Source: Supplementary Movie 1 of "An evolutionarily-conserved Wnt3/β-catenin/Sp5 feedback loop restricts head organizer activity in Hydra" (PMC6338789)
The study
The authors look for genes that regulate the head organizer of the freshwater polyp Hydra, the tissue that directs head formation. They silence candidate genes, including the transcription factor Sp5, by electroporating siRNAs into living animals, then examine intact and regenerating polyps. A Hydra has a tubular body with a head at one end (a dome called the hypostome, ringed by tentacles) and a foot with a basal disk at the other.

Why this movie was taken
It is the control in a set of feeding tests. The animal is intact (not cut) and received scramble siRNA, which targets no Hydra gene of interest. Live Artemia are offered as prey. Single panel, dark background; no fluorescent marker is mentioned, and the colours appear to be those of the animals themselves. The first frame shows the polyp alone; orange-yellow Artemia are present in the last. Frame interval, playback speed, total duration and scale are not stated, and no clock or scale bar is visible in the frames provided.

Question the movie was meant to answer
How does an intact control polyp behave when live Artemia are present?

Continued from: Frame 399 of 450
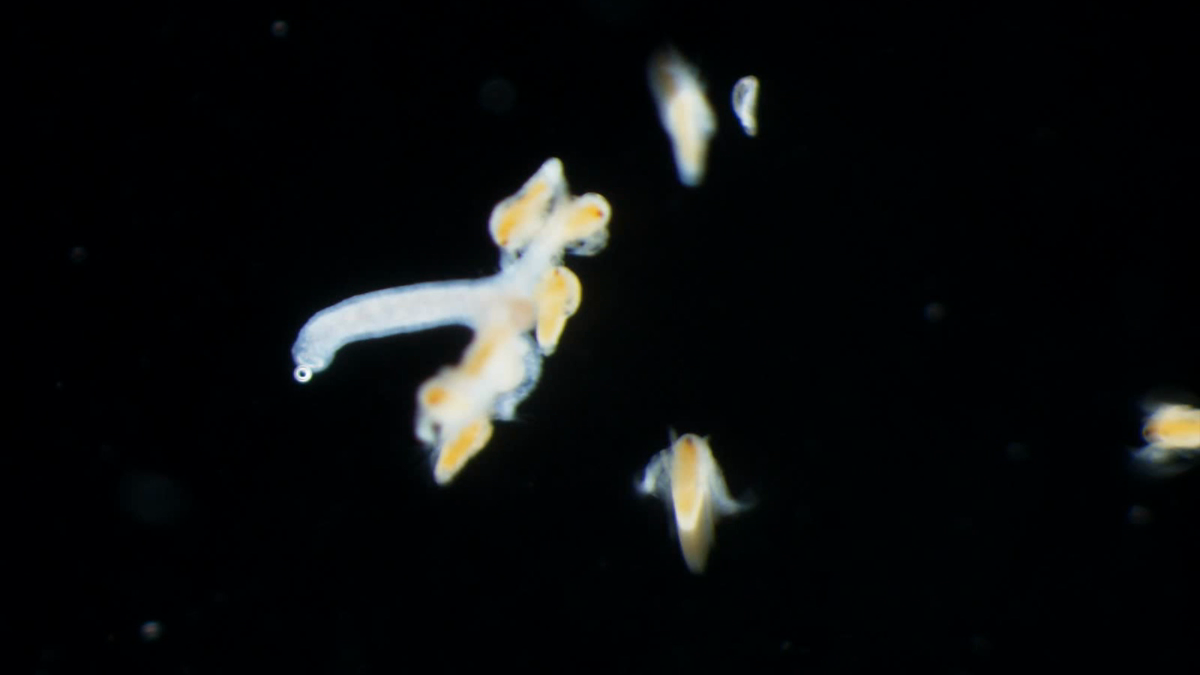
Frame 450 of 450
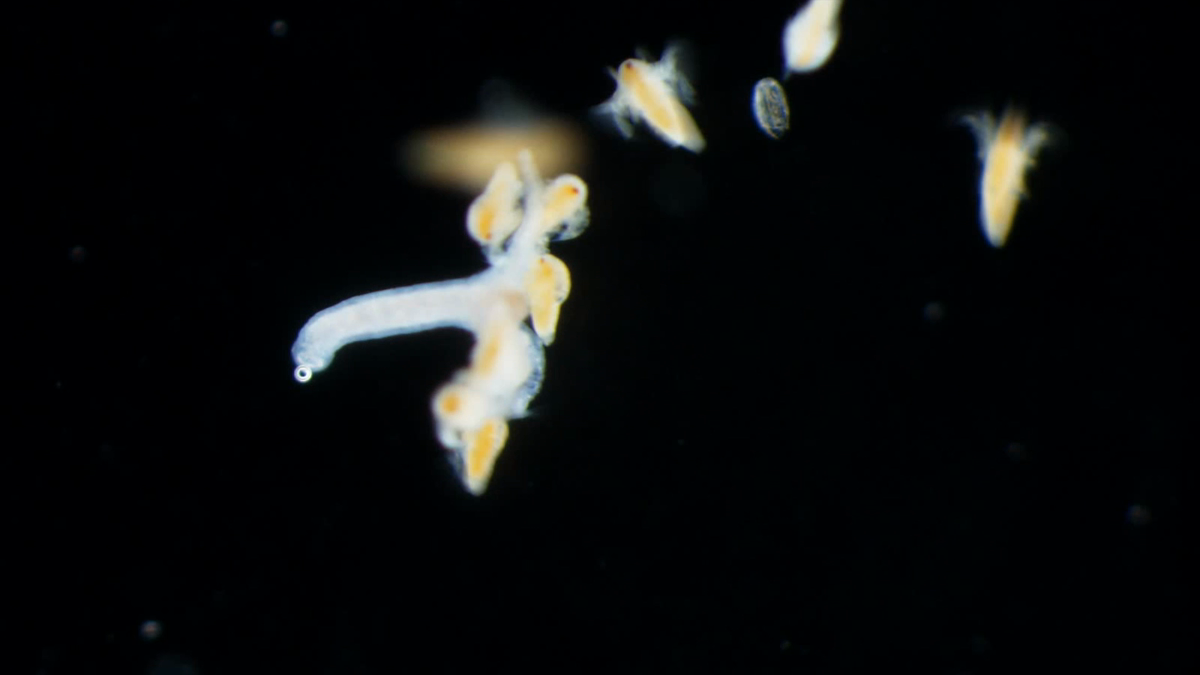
The polyp ends the movie holding about seven Artemia gathered around its head, three on the opposite tentacle and about four in and beside the inner bundle, with no visible swallowing. The head turns slightly as one unit: the opposite tentacle and its captives swing footward while the inner bundle swings away from the column. One-sided epithelial contraction just below the head could drive this, though loaded tentacles bending separately would look similar.

A thin tip emerges between the opposite tentacle's two outer captives and stays exposed. It could be relaxing, but the footward swing may simply have uncovered it, so the earlier disappearance need not have been retraction. The captives keep nearly fixed poses while a free Artemia rows past the head, further supporting venom or tight tethering. The blurred animal over the tip leaves it undisturbed, probably at another depth.

No gape or column bulge is resolved. This control therefore shows capture and retrieval by a normally patterned head, but the clip ends before ingestion can be confirmed, so it is not evidence of failed swallowing.

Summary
The polyp catches prey with its tentacles and draws it toward its head. In Hydra generally, nematocysts tether and poison prey, and contractile epithelial cells, coordinated by the nerve net, bend the tentacles; feeding runs from tentacle writhing to a ball of tentacles to mouth opening [PMC5922975]. No clock is shown, so times are frame numbers; most images appear twice, so adjacent frames are often not separate observations.

At frame 1 the polyp is extended and alone. Artemia arrive before frame 18, and the first tentacle movements fit water drag, which probably carries one empty tentacle across the column by frame 24. The first Artemia stays with the longest tentacle from about frame 40. By frame 71 about three are held, and by frame 91 the longest tentacle hauls its catch toward the head. A fifth is held by frame 114 and a sixth, on the fork-ended tentacle, from about frames 118–144. Hauling is stepwise: the opposite tentacle shortens between frames 189 and 246, and the inner bundle tightens by frame 303. A seventh joins at about frame 320, and the remaining outlying captive closes up by frame 399. At frame 450 about seven Artemia surround the head. The foot stays anchored, while the foot-to-mouth distance ends roughly 15% shorter in projection. No nematocyst discharge, open mouth or swallowing is resolved.

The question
The intact control polyp catches about seven live Artemia and pulls them toward its head, while its column remains attached and mostly extended. The movie answers the question partly. It is clear for capture and gathering: frame 1 shows empty tentacles, frame 71 several probable captives, frames 91–246 retrieval and frame 450 the catch around the head. It is unclear for ingestion, because no gape, prey entering the mouth or column bulge is visible, and prey crowd the mouth from about frame 246. A pigmented patch that is probably the hypostome stays recognisable to the end without visibly spreading over prey. The clip could simply end too early: the regenerating control polyp in the companion movie also ends with many prey around its head and no clear swallowing. One control animal sets a baseline, but cannot by itself show what Sp5 silencing changes.

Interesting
First, retrieval looks local. By frame 91 the loaded tentacle hauls while the empty one along the column and the fork-ended one barely change, and between frames 189 and 246 the opposite tentacle shortens while the inner bundle hardly moves. The two tips beyond the column vanish at different times and partly by passing behind it, so they are weak evidence for a shared signal. One tentacle beside the hypostome did contract early without visible prey, which leaves room for wider signalling. Confidence is moderate. Calcium imaging of epitheliomuscular cells and neurons, with prey touched to one tentacle, would test it.

Second, the polyp keeps catching prey (about frame 320) while holding several uneaten ones. Several Artemia attached to each tentacle is normal full capture in Hydra [PMC8523708], so captured prey probably does not suppress nematocyst discharge before the gut fills. Well-fed Hydra do lose the feeding response [PMC5922975]. Capture is fairly secure, the explanation speculative. Compare discharge in starved, prey-holding and fed polyps.

Third, captives quieten long before the end. The one on the beaded tentacle changes shape about a third as much between images after frame 170 as before, and one on the opposite tentacle is nearly still late on, while a free Artemia still strokes strongly. Quieting is uneven, since one inner captive still moves an antenna around frames 246–266. Venom could cause this, but tight tethering or exhaustion could too; confidence is moderate. Score the appendage beats of captives over time, remove some to see whether they recover, and compare them with mechanically held Artemia.

